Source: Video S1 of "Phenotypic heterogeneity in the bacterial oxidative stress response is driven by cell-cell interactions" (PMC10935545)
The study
The authors grow Escherichia coli in a "mother machine" microfluidic device, expose the cells to hydrogen peroxide (H2O2), and ask how and why individual, genetically identical cells differ in their oxidative stress response.

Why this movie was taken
It is part of the basic description of the response in wild-type cells. Cells sit in single file in narrow trenches (25 µm long, 1.2 µm wide), closed at one end and open at the other to a channel of flowing medium; the frames do not label which end is open. One panel shows a row of trenches in the CFP channel only. Cyan is SCFP3 made from the grxA promoter on a low-copy plasmid, a reporter of the activity of OxyR, the regulator that senses H2O2. The cells are non-motile (flhD deleted). Medium with 100 µM H2O2 flows from time 0 onwards. Images every 3 min at 37 °C; the printed clock runs from -150 to 756 min. Scale bar 10 µm.

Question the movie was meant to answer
How does reporter signal behave over time before and during constant H2O2 treatment, and how does it compare between cells and positions in the trenches?

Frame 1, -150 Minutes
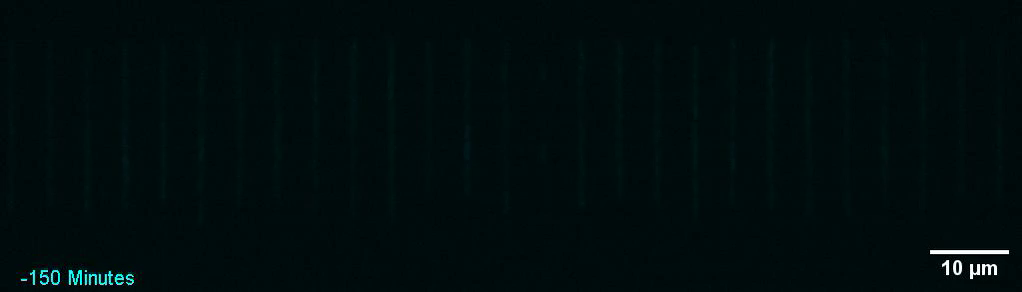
Each trench holds a single file of genetically identical E. coli that grow and divide, pushing their kin toward the open end, where flow carries them off. Aerobic metabolism constantly makes a little H2O2, and in unstressed cells the peroxidase AhpCF and catalases are known to hold it at nanomolar levels. When H2O2 outpaces them, it oxidises OxyR to a disulfide form that activates ahpCF, katG and grxA. Glutaredoxin 1, the grxA product, helps reduce OxyR again, closing a negative feedback loop. Here the grxA promoter drives SCFP3, a stable protein probably lost mainly by dilution through growth, so brightness reports OxyR activity over the recent past rather than instantaneously.

The treatment will test how that loop settles under constant H2O2, and whether position matters: cells nearest the channel meet the oxidant first and, by degrading it, could shield those deeper in.

Now, 150 min before H2O2, OxyR is probably mostly reduced and the promoter near its basal rate. SCFP3 is barely above background along the trenches, with no consistent gradient between their ends. A few stretches are slightly brighter, which may reflect basal expression or plasmid copy number differences, though autofluorescence could contribute at this level.

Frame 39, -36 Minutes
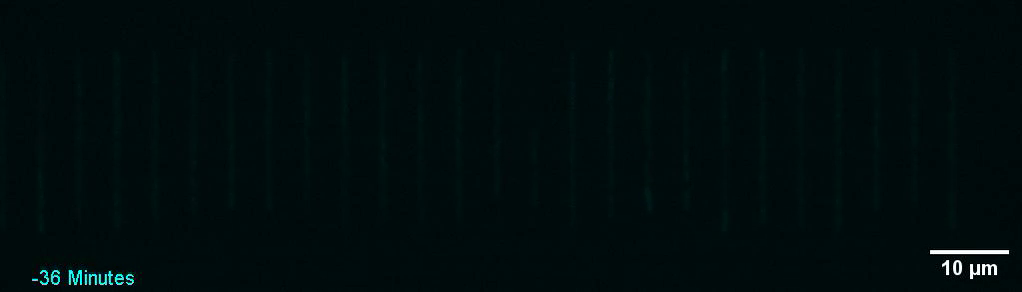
OxyR activity stays at its basal level: over these 114 min, with H2O2 still absent, SCFP3 remains barely above background in every trench, with no upward trend and no lasting gradient along the files. The cells' own scavenging probably keeps pace with the H2O2 their metabolism makes. Because the reporter is stable and would accumulate if the promoter were even modestly induced, a flat signal also argues that growth in the device and repeated illumination do not noticeably trigger OxyR.

The slightly brighter stretches do not hold their places. Those seen at the start have faded or gone, and others now stand out faintly, as expected if small differences in expression or plasmid copy number are diluted by growth and carried out with departing cells, though some are near the noise.

The files begin at a common level at one end but stop at varying points at the other, toward the scale bar. That ragged end is probably the open one, where cells are shed.

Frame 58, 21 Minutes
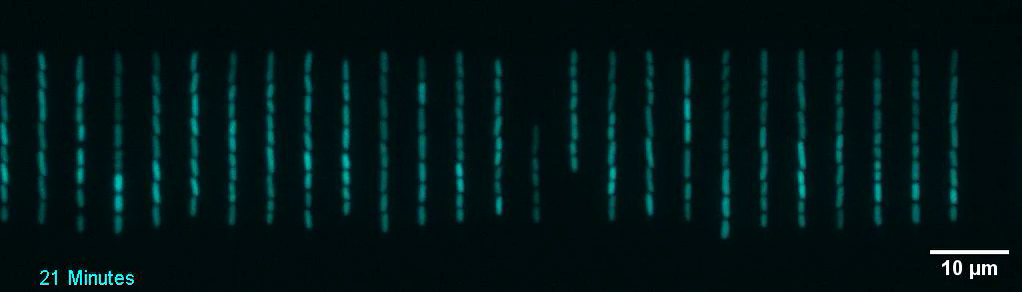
H2O2 has overwhelmed the cells' basal scavenging and switched on OxyR almost everywhere. SCFP3 is still basal at 3 min, first detectable at 6 min, clear along the files by 12 min and much brighter by 21 min. In earlier work OxyR activation was maximal within a few minutes of constant H2O2 (PMC9827559), so the lag probably reflects medium exchange plus expression and fluorophore maturation.

The cells also pay at once in growth. Files that doubled about every 47 min before treatment slow to roughly 70 to 90 min in the first 10 min, then recover to about 54 min by 21 min. H2O2 is known to disable iron-sulphur enzymes, so metabolism probably stalls until scavenging catches up.

Both ends of nearly every file respond together, so oxidant is evidently getting past the outer cells. Many files are somewhat brighter toward the probable open end, hinting at shielding, but others are bright near the opposite end. Neighbouring kin differ too, perhaps through exposure, scavenger levels or plasmid copy number.

One file has lost its outermost cells since 12 min, supporting the earlier guess about which end is open. Its neighbour's few visible cells are dimmer, with no fluorescent cells deeper in that trench.

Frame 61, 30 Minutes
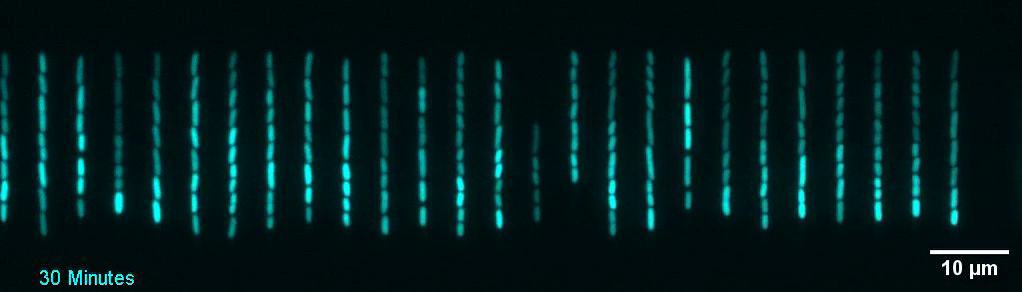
OxyR keeps driving the grxA promoter, and SCFP3 accumulates faster in some cells than others, so induction now looks more uneven. The gradient toward the shedding end has strengthened, from roughly 1.5-fold to twofold in a typical file: in one, the outer cells brighten strongly while those near the closed end stay dim. This supports outer cells degrading H2O2 and lowering exposure deeper in. It cannot be the whole story, because one file is brightest in its inner half and several outermost cells are dimmer than their inner kin.

Growth has recovered from its initial stall: files now lengthen with a doubling time near 47 min, as before treatment, so induced defences are probably already protecting metabolism. One shortened file lengthens by about 10% in 9 min. Outward pushing has expelled strongly induced cells, confirming the open end.

The sparse file is an exception, since its cells do not lengthen measurably. They remain dim, yet their SCFP3 rises by about half in these 9 min, so arrested cells still make protein. With no dilution, their low brightness must reflect slow synthesis, from damage, weak exposure or poor expression.

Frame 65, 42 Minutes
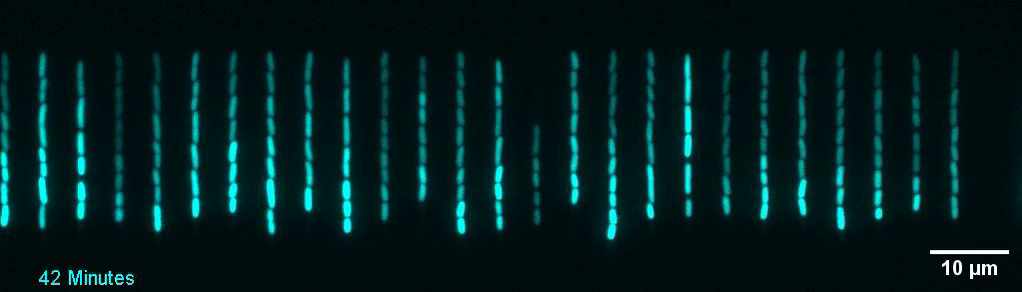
OxyR's response is now splitting by position. SCFP3 keeps accumulating in many outer cells but has levelled off or faded slightly in many cells near the closed end. Because the reporter is stable, fading in growing cells suggests that synthesis has fallen below dilution, probably as induced AhpCF and KatG, here and in outer kin, lower the H2O2 reaching them.

Growth also keeps removing the responders. The short file that still had free space lengthens by about 15% in 12 min, matching the earlier rate. In another file, the exceptionally bright outermost cell is expelled between 36 and 39 min, leaving much dimmer kin. They have not jumped in brightness by 42 min, which is too soon to test whether that cell shielded them.

Position still does not explain everything. Some dim outermost cells were shed or brightened only slowly, and one file remains brightest in its inner half. It lengthens little, so weak dilution may contribute.

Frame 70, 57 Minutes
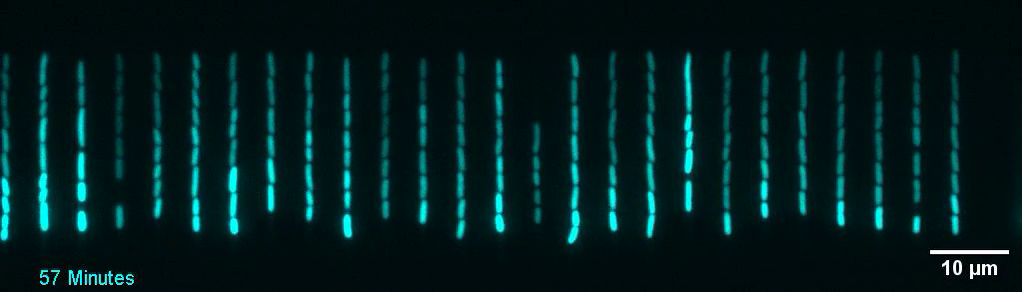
The OxyR response is passing its peak across much of the population. SCFP3 keeps fading in many cells near the closed end, while highly induced outer cells are shed and usually replaced by dimmer kin. In one file the outermost cell leaves between 45 and 48 min, and its newly exposed kin are still only moderately bright at 57 min. That fits cells already adapted by induced AhpCF and KatG, so exposure at the trench mouth no longer guarantees strong induction.

One very bright cell reaches the mouth, lengthens slightly without visibly dividing, and is lost between 54 and 57 min. In the next file, a bright cell stays in contact with a much dimmer inner neighbour as both move outward. A smooth H2O2 gradient alone would not produce this step; probably the stable reporter also preserves differences in expression, growth or earlier exposure.

In the dimmest full-length file, the second cell from the mouth vanishes between 51 and 54 min while the cells on either side stay in place, leaving a cell-length gap. Such sudden loss inside the trench is probably lysis, a sign that adaptation came too late for some cells. The short sparse file still barely grows.

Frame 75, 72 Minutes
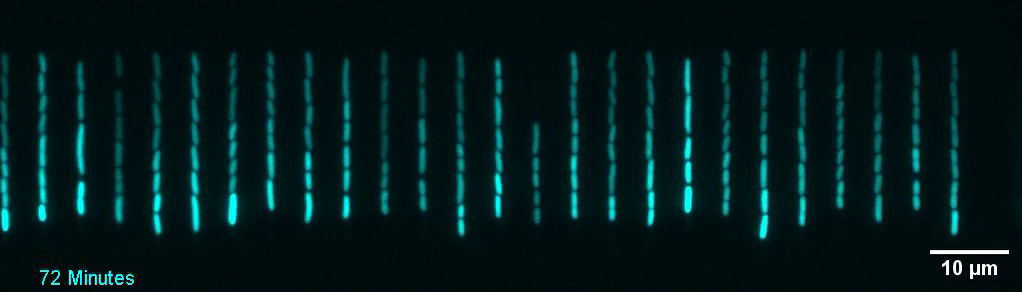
The population is moving from its initial burst of OxyR activity toward a lower, position-dependent response, although H2O2 is still flowing. SCFP3 fades further along many inner files, and growth is clearing the cells that were induced most strongly. In one file, the long, very bright outermost cell leaves between 60 and 63 min, and the kin exposed behind it are less bright.

The trench mouth still seems to carry more oxidant. In two neighbouring files, outermost cells brighten modestly over about 9 min, consistent with renewed grxA transcription exceeding dilution even in adapted cells.

The dimmest full-length file closes its gap by 69 min as its inner cells advance about 4 µm. An intact, non-fluorescent cell should have kept that space, which fits lysis of the missing cell. This outward growth suggests strong dilution contributes to the file's dimness. The short sparse file, by contrast, does not lengthen. The long-bright, slow file now fades too, so it is probably adapting late.

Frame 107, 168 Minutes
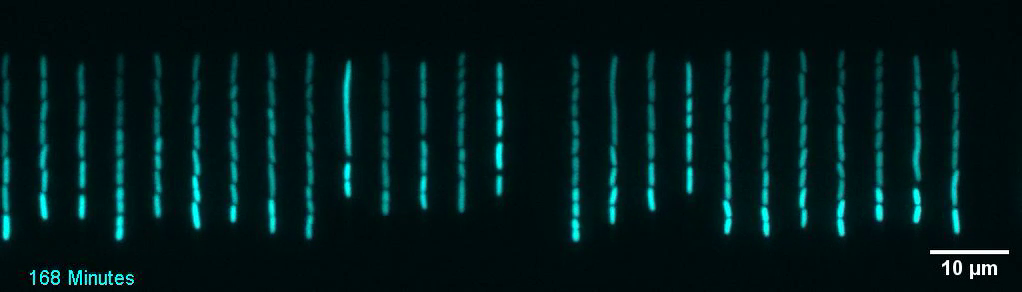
The population has settled into a persistent, position-dependent OxyR response. Under constant H2O2, SCFP3 stays low in most cells near the closed end and higher near the mouth, even as growth turns the outer cells over. As kin are pushed outward they probably meet more oxidant and restart grxA transcription, while outer scavenging shields those deeper in. The formerly dimmest full-length file now has a strongly induced outer half, so its cells were not simply unable to express the reporter.

Exceptions remain. One file loses its outer cells by 135 min; the remaining cells barely lengthen for several minutes, then grow at about half the usual rate and brighten together by roughly half by 168 min. Slow growth alone would raise SCFP3 less than that, so synthesis probably rose too. Lost shielding could explain both the slowing and the induction.

Elsewhere a bright closed-end cell elongates to about 12 µm without visible division, perhaps because H2O2-induced DNA damage triggered SOS. A similarly long cell in another file is dimmer, so filamentation and OxyR output are not tightly coupled.

The non-growing sparse file empties abruptly: all but one of its cells vanish between 102 and 105 min and the last is gone by 108 min, favouring washout over independent lysis.

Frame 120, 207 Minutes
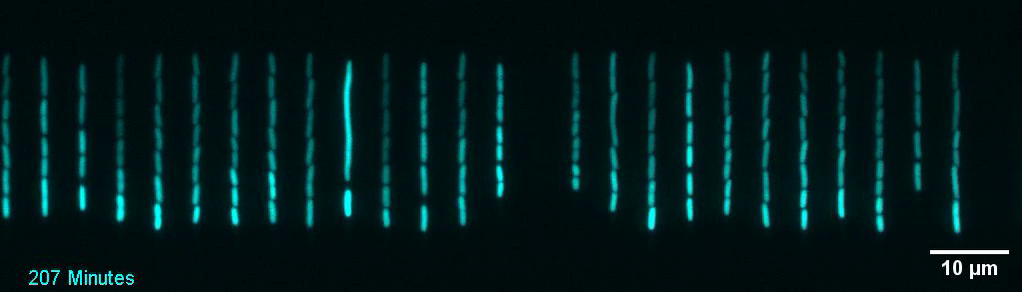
The population stays in its adapted steady state, but each cell's OxyR output still tracks its distance from the oxidant. In one file the two brightest outer cells are lost by 174 min, exposing a long, moderately bright cell; it brightens steadily as it lengthens toward the mouth, then is lost between 195 and 201 min, leaving much dimmer kin. A nearby file loses its bright outer cells by 174 min too, and the dimmer cells behind them become bright by 195 to 201 min. Because these cells brighten while growing, synthesis must outpace dilution. Exposure at the mouth probably renews grxA transcription, so the gradient is continually rebuilt rather than inherited.

The bright closed-end filament reaches about 15 µm, still undivided. It grows only about a quarter in 39 min, so weak dilution may help keep it bright. The dimmer filament has divided into shorter cells, showing that its elongation was reversible.

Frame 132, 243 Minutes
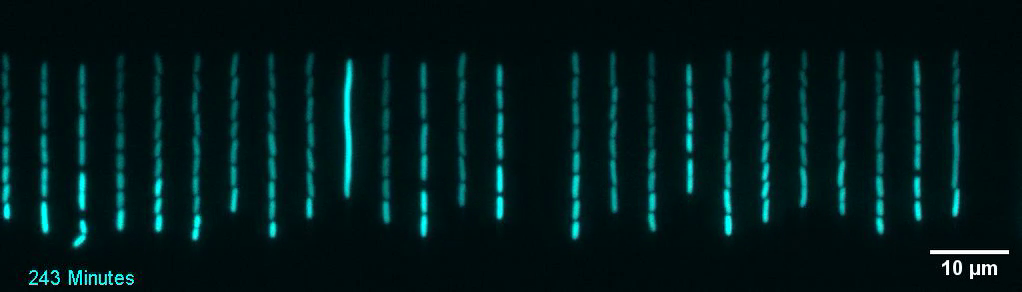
The population stays adapted, with OxyR output low near the closed ends and rebuilt at the trench mouths as cells turn over. In one file, the bright outer cells leave between 213 and 219 min and expose moderately bright kin; the outer position is strongly induced again by 231 to 237 min. Renewed H2O2 exposure therefore probably drives synthesis above dilution within about 15 min.

Adapted cells still grow well. One short file lengthens steadily by about 40% from 207 to 231 min, a doubling time near 50 min, and its outermost cells brighten as they approach the mouth.

The filament loses its bright outer neighbour between 219 and 225 min but does not divide. It reaches about 17 µm, growing only about 15% in 36 min, so weak dilution probably helps maintain its SCFP3.

Elsewhere two bright cells separate from their inner kin by 237 min. The outermost bends out of the trench, probably deflected by flow, but has not washed away by 243 min.

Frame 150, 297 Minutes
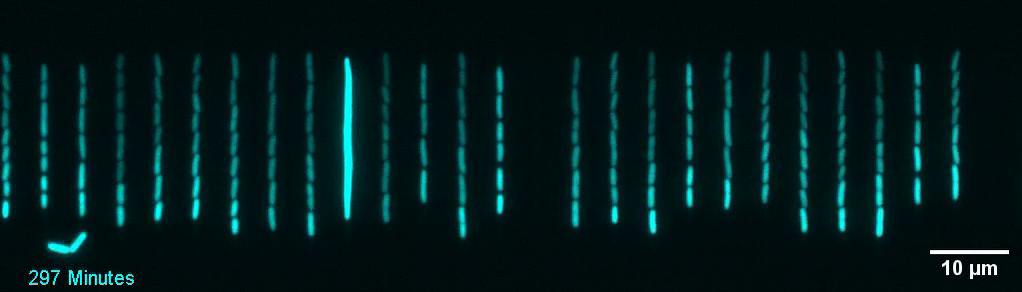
The population holds its adapted gradient, with growth shedding strongly induced cells and the mouth position being re-induced. In the file at the end of the row, a long outer cell loses its bright neighbour by 252 min. Over 18 min it then brightens and lengthens from about 9 to 12 µm and bends into the channel. A constriction about a third of the way along it deepens from 264 to 276 min, so this filament was finally dividing when it was lost by 279 min. Its dimmer kin extend about 26% from 279 to 297 min, a doubling time near 50 min. Their outermost cell still brightens, so renewed grxA transcription exceeds even rapid dilution.

The bright filament is alone in its trench and reaches about 20 µm, growing only about 17% in 54 min. It seems brighter still, although its display is near saturation. Weak dilution slows loss but cannot raise SCFP3, so synthesis probably continues, perhaps because no outer kin shield it.

Elsewhere two bright cells are expelled together and remain end to end, possibly incompletely separated sisters.

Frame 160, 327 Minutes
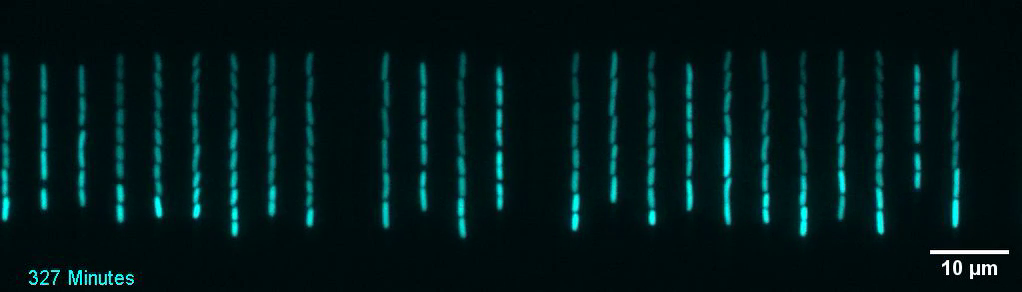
The bright filament is lost after hours of elongation without division, while its kin in other trenches hold the adapted OxyR gradient. After reaching about 22 µm, still lengthening by about 7% in 24 min, the intensely SCFP3-positive cell is present at 321 min and gone by 327 min. Its growth therefore never stopped, and what failed was division. It leaves an empty trench, with no inner sibling to repopulate it. Lysis that released its SCFP3 or washout into the flow could each explain this; no partial exit is seen.

Elsewhere, a cell midway along one file brightens from 312 to 327 min while its outer neighbour remains dimmer. Position alone would predict the reverse, so this cell probably has higher exposure, weaker scavenging or reporter accumulation outpacing growth. In another file, moderately bright outer cells brighten by 327 min, consistent with renewed induction at the mouth.

The expelled pair has separated by 303 min and both are gone by 312 min, so their connection was only transient.

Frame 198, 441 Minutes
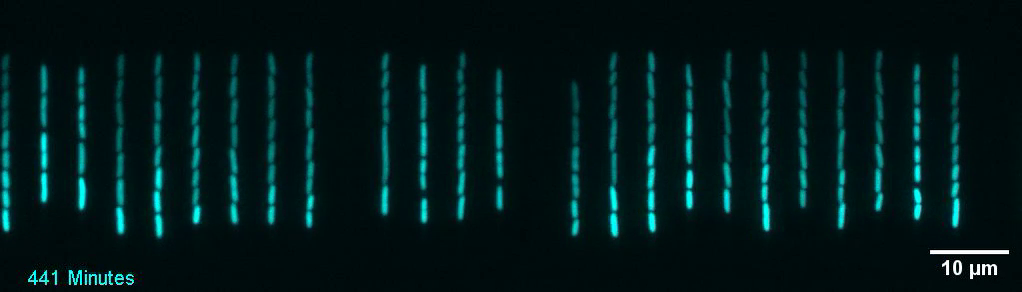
The population keeps its adapted gradient, but individual cells depart from it. In one file, the bright outer cells present at 402 min are gone by 417 min, exposing a dim cell. It neither lengthens nor brightens before it is lost by 435 min, although the growing kin just behind it brighten by more than half and are intensely SCFP3-positive by 441 min. Those kin probably restarted grxA transcription on renewed exposure; the cell nearest the oxidant was probably inactive or dying.

Next to the filament's emptied trench, inner cells of one file brighten by about half from 321 to 369 min while inner cells elsewhere stay unchanged, then fade. Position cannot explain this excursion; local exposure or scavenging probably does. The mid-file bright cell reaches its mouth by 345 min and is gone by 372 min, having lengthened only about 6%. It was mostly pushed outward by dimmer, growing kin, so weak dilution is part of its brightness.

Another file regrows about 25% in 18 min, so adapted cells still grow well. Beside the other empty trench, a whole file slides about 4.6 µm outward between 429 and 432 min, keeping its sequence of dim and bright cells. It expels its brightest outer cells and leaves the closed end vacant.

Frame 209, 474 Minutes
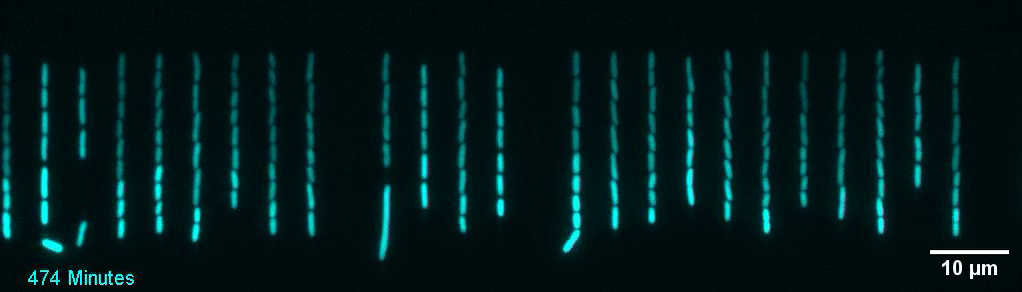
The population keeps its adapted gradient, and trench-mouth exposure still reactivates OxyR even in a slow-growing cell. In one file a long, moderately SCFP3-positive cell loses its outer neighbour between 453 and 456 min, then becomes intensely bright by 474 min. It lengthens only from about 9 to 10 µm, a doubling time near 80 min, with no visible division. Weak dilution would only preserve SCFP3, so renewed grxA transcription is likely, and it ends separated from its inner kin.

In a nearby file the bright outermost cell bends into the channel from 456 to 468 min. By 474 min a shorter bright cell lies outside, probably one of its daughters, and kin behind it are also leaving together, opening a gap.

The displaced file first regrows part of the way toward its vacant closed end; its three innermost cells then slide the remaining 3 µm or so inward by 450 min, opening a gap farther out that growth closes by 462 min. Several outer cells in this file then brighten together, probably from greater shared exposure.

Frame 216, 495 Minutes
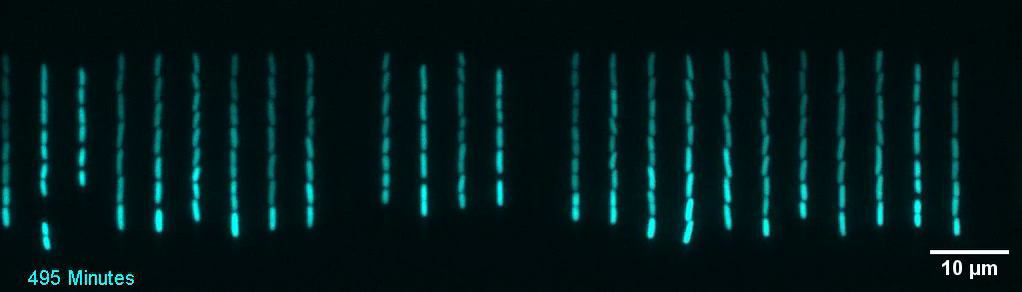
Adapted cells keep growing and clearing strongly induced kin, while OxyR output is rebuilt near several mouths. In one file, the outer cells brighten intensely from 474 to 495 min while the whole file lengthens by nearly 30%. Synthesis from the grxA promoter must therefore outpace dilution there.

Reaching the mouth is not enough for a fast, strong response. The slow, bright long cell is lost between 480 and 486 min, and the kin behind it extend about a third in 21 min (doubling time near 50 min) but are only modestly brighter by 495 min. Residual scavenging, rapid dilution and their still-recessed position could all contribute.

Elsewhere, a very bright cell lies across its trench mouth until 492 min as inner kin press its bright neighbours outward; all three are gone by 495 min. Next door, the expelled cell divides by 486 min, so a cell outside the trench can still complete division in full H2O2. That pair vanishes as a similar pair appears in the emptied mouth, perhaps relocated by flow, perhaps inner kin that slid out.

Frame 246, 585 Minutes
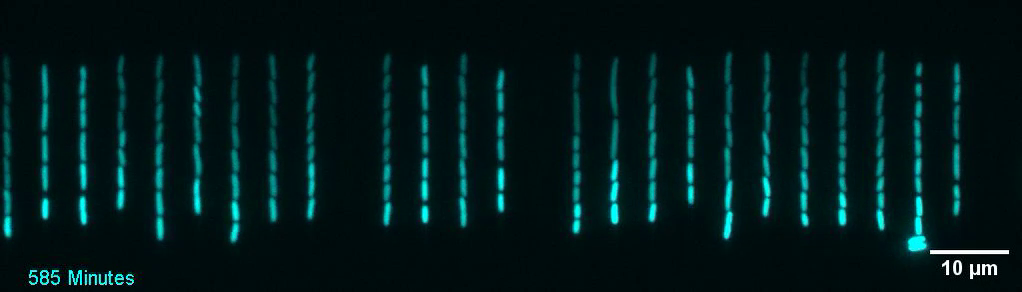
The population still holds its adapted OxyR gradient after nearly ten hours of H2O2. In the file with the separated pair, inner kin extend about 20% in 15 min, again a doubling time near 50 min, and close the gap while the pair barely moves. The bright outer cells bend into the channel by 525 min and are gone by 540 min. The outermost cell left behind, only moderately bright, becomes strongly SCFP3-positive by 570 min, so induction at this mouth is rebuilt within about 30 min.

In another file, cells pack obliquely against the closed end behind a bright cell that lies across the mouth at 498 min. When the outer cells are lost by 501 min, the inner end recoils about 1 µm from the closed end and stays there. Growth evidently compresses a blocked file, and shedding relieves it. The space left is shorter than a cell, so trench shape or debris could hold it as well as a dead cell's remains. Several files with similarly recessed inner ends also stay brighter at depth, perhaps because their shorter files shield less.

Near the row's end, a bright cell lies across a mouth at 570 min and a compact cluster at 585 min, so shed kin can linger there.

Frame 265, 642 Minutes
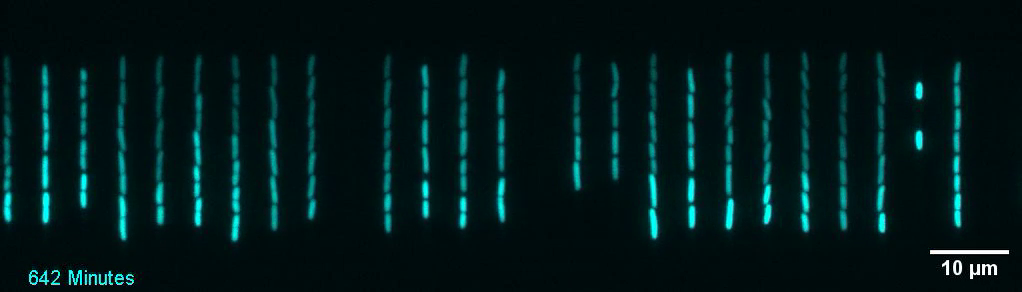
The population holds its adapted gradient, but one crowded file is almost emptied, leaving survivors whose OxyR output rises. The shed cells clustered at that mouth are still there at 594 min; by 603 min they are gone and the file behind them is five cells separated by gaps. Flow may have pulled out kin along with the cluster, though lysis, or non-fluorescent cells hidden in the gaps, could also explain the spacing. By 624 min only two remain, and by 642 min both are intensely SCFP3-positive. They lengthen only about 10% in 18 min, so weak dilution helps retain the reporter, but the rise needs continued grxA transcription, probably because few kin now scavenge H2O2.

The file at the row's end loses outer cells by 612 min, then regrows about 40% in 30 min (doubling near an hour) while brightening along its length, so synthesis outpaces dilution there too. Two neighbouring files lose bright outer cells by 633 and 642 min; their exposed kin are still only moderately induced.

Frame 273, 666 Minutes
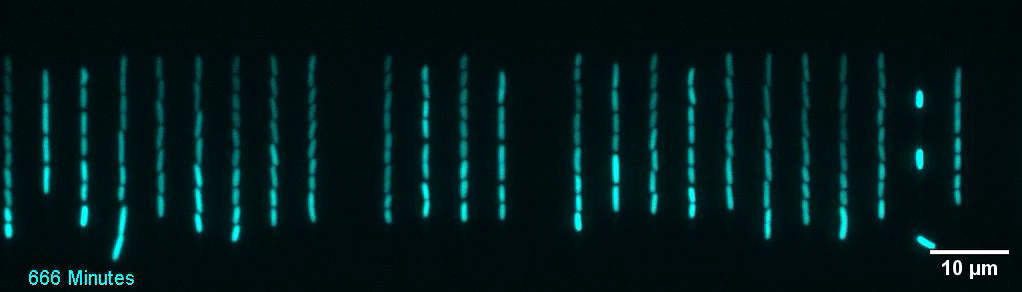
Adapted cells keep rebuilding the OxyR response at trench mouths as growth clears induced kin. The two neighbouring files left moderately induced at 642 min now turn strongly SCFP3-positive. One lengthens about 40% by 663 min, a doubling time near 45 min, so grxA transcription must outpace fast dilution. The other grows about 25% in 24 min and is brightest one cell in from the mouth, so local growth or scavenging also shapes output.

Elsewhere, a long, moderately bright cell loses its bright outer neighbours by 645 min. By 663 min what is probably the same cell lies bent into the channel, separated from its kin and much brighter, consistent with renewed H2O2 exposure.

The two survivors in the emptied trench stay intensely bright, lengthen little and drift apart, probably adapted poorly or damaged. A shed cell resting outside since 654 min probably came from the end file, whose bright outermost cell left just then.

